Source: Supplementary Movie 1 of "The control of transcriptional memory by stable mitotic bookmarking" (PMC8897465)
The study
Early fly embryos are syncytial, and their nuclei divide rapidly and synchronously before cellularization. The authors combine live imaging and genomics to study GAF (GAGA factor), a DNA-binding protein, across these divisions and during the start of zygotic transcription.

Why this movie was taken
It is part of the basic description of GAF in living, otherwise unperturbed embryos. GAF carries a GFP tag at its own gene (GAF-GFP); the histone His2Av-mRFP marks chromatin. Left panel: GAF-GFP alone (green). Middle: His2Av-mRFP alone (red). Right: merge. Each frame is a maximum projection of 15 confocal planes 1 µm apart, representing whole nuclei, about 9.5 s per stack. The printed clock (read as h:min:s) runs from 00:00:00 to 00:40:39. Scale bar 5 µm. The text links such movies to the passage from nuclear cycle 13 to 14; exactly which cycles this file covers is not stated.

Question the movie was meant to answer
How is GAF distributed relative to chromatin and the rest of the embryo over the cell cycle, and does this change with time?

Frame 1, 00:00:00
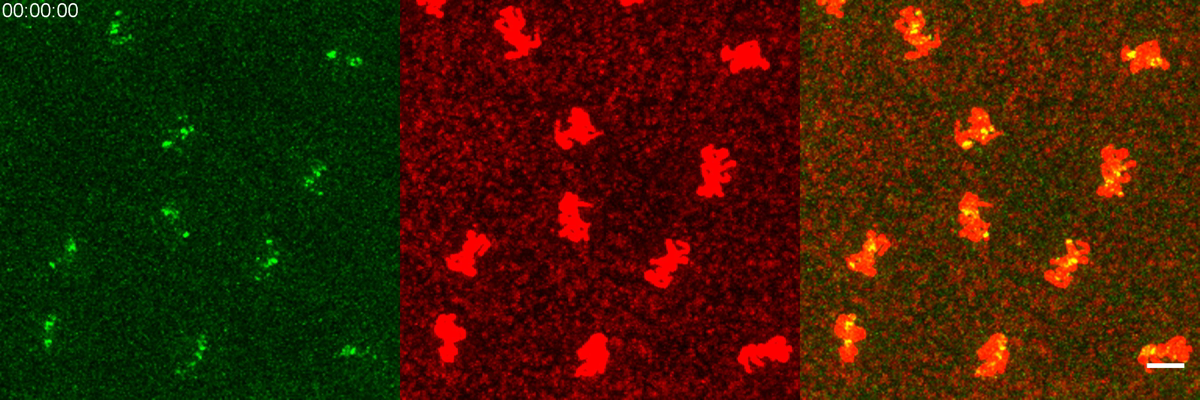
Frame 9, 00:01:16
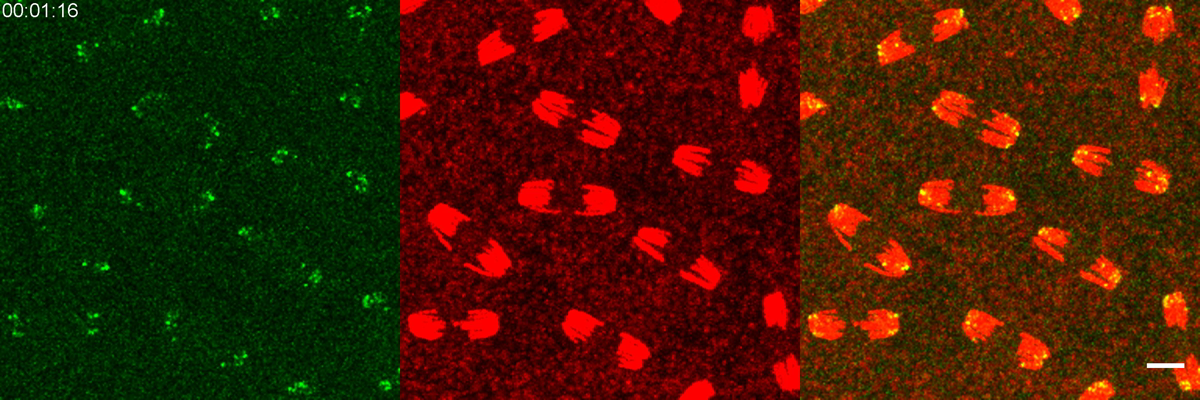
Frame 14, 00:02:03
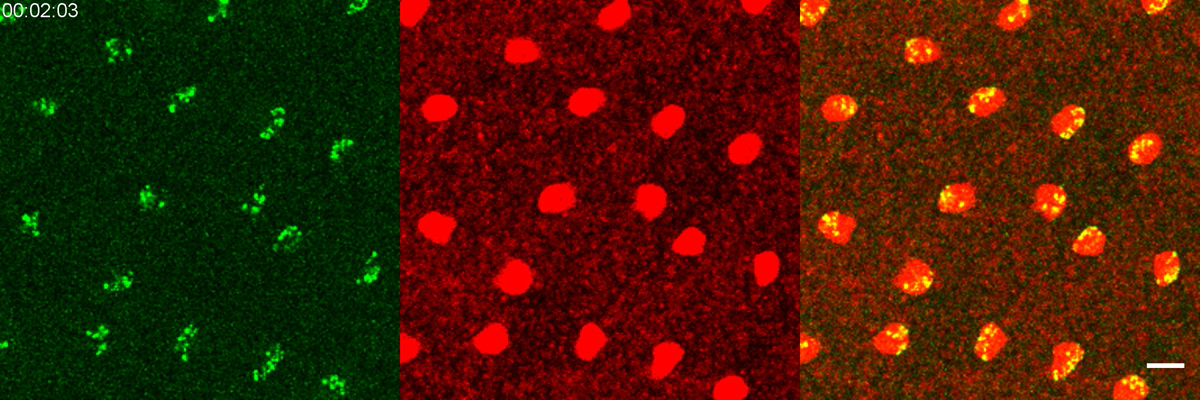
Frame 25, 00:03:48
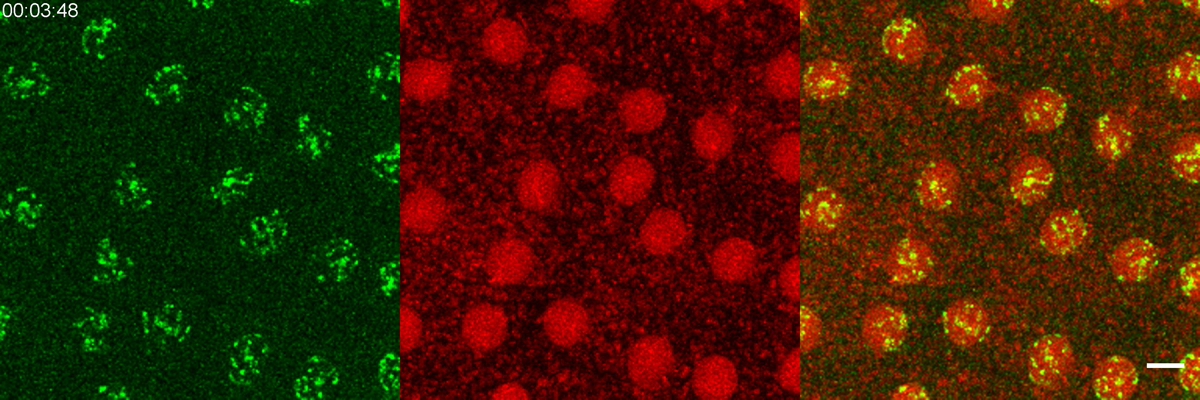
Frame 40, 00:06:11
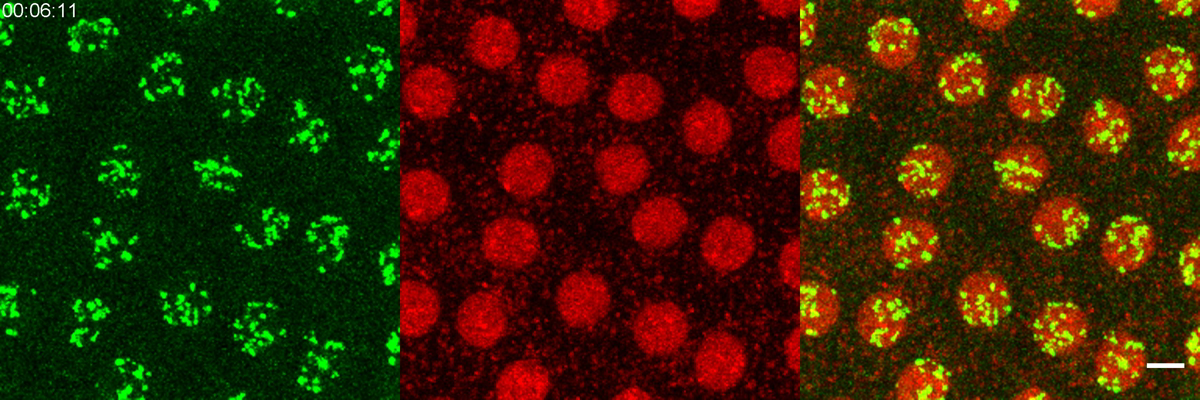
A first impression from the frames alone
Focal GAF kept on chromosomes drops sharply after the first recorded mitosis. Seen: several clear GAF foci sit on each chromosome mass in the first mitosis, but only faint traces remain at the matched stage of the second and third. Earlier measurements in these notes put the first at roughly five to eight times the later two at anaphase onset. If retention carries memory, it would be weakest just before cycle 14, when memory should matter most. Inference: possible causes are longer mitoses giving slow sites time to empty, more chromatin sharing the GAF, or cycle-specific modification. The later cytoplasm is not dimmer, so simple bleaching is unlikely.

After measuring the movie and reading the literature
Less GAF stays on chromosomes each successive mitosis
In one fly embryo filmed through three successive divisions, the bright spots of the regulator GAF left on chromosomes just before they separate become dimmer each time; between the last two divisions about half of this is explained by GAF having longer to fall off, and the rest has no proven cause.

The limits come first. This is one embryo; the first mitosis begins after its nuclear envelope has broken down, and no other movie opened shows GAF in mitosis. The cause of the finding is therefore untested.

When a fly nucleus enters mitosis, most GAF leaves its chromosomes but some stays in bright foci. The first reader saw clear foci in the first recorded mitosis and nearly none in the next two. I tracked 10, 15 and 26 metaphase plates, each aligned to its own anaphase. Just before anaphase, total GAF per plate is 26.2k, 13.7k and 8.9k, and focal signal 16.8k, 5.4k and 1.2k. All 10 first-mitosis plates exceed every second-mitosis plate, with either of two measures. All 15 second-mitosis plates exceed every third-mitosis plate with plate masks, but only 1-4 of 15 do with fixed disks. So the fall is stepwise, not a single drop, and its stated size depends on the intensity cutoff.

Clipping, general bleaching and focus do not explain it. One to two minutes after anaphase the foci brighten again to similar peaks, 188, 182 and 169, so the optics can still see them. Against a metaphase-specific cause, total GAF per daughter nucleus then also falls by about 1.2-1.3 per step.

Time explains about half of the second step. NEBD to anaphase takes about 133 s, then 169 s. Matched by time since NEBD, the focal ratio falls from 4.6 to 2.0, or to 1.7-1.9 with disks, and the total ratio from 1.55 to 1.27. One more frame of shift makes the residual indistinguishable from one at the highest cutoffs, so it is modest and sensitive to timing error.

The first step stays open. A mitosis 57 s shorter would erase it; published intervals argue against such a difference. Dilution among more nuclei is not favoured for the second step, because late-interphase load is not lower, although clipped, and published nuclear GAF is nearly constant.

The paper plots one mitosis only. Its Fig. 3 shows accessibility at retained gene loci rising from nc11 to nc13, opposite in direction to these foci. The authors assign large puncta to heterochromatin, so weaker foci need not mean weaker memory. I found no published comparison between cycles. The decisive test is unclipped stacks of several embryos starting before NEBD of nc11, with metaphase length varied.

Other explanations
1. Timing alone, 25%. For: halves the M2-M3 focal drop; with one extra frame of shift the residual is no longer distinguishable from 1 at the two highest cutoffs. Against: residual above 1 at the measured 4-frame shift at every cutoff.
2. More genomes sharing a fixed GAF pool, about 12%. For: M1/M2 total near 2; per-daughter total 1-2 min after anaphase falls 40k/34k/27k. Against: late-interphase GAF per nucleus is not lower before M3 (156k vs 132k, both clipped); mitotic cytoplasm not lower; published nuclear GAF nearly constant nc10-13.
3. Photobleaching, 5%. Against: cytoplasm and field mean do not fall, foci recover. Selective bleaching of the stable fraction not excluded.
4. Depth, plate size, crowding, one embryo, about 13%. For: plates shrink 1150/990/815 px; disk measure is noisier in M3. Against: post-anaphase focal peak 188/182/169 and sharper red edges.
5. Cycle-specific modification or heterochromatin change at foci: could cause the residual; untested, part of the best explanation.

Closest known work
Nearest: PMC8897465 (opened, the source). Same: GAF on mitotic chromosomes declining within nc13-14 mitosis. Different: no other mitosis compared. What is left as new: the stepwise fall per plate over three mitoses and its partial explanation by clearance time.
PMC12268169 (opened, passages): RICS of GAF nc10-14, nuclear concentration nearly constant nc10-13, similar across each mitosis; interphase, no anaphase chromosome measurement found.
PMC8079149 (opened, passages): sfGFP-GAF puncta and mitotic retention, images nc10-14; no per-mitosis quantification in passages read.
PMC3813724 (opened): metaphase-anaphase interval constant across cycles in each embryo; no GAF.
PMC10898259 (opened, passages): nc11-13 centrosomes, no GAF.
PMC11588057 (opened, searched): no mitosis terms.
PMC8426247 (abstract only): ASH1 mitotic attachment, no cycle series.

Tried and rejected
Rejected as main causes: clipping (wrong direction); general bleaching; focus loss; duplicate frames; optical dimming of foci (post-anaphase peak 188/182/169). Uninformative: correlation of focal signal with anaphase frame within each mitosis (rho 0.06, -0.03, -0.25, none significant). Not used: M2 peak-intensity fit, which did not converge; automated interphase counts (107 at frame 30, wrong). Blob counts are equal only at a near-noise cutoff (7.4/7.3/6.9 at 25; 5.7/5.2/2.3 at 40), so 'same foci, dimmer' is not claimed. The 3-frame NEBD shift used first was replaced by 4, nearer the measured 3.8.

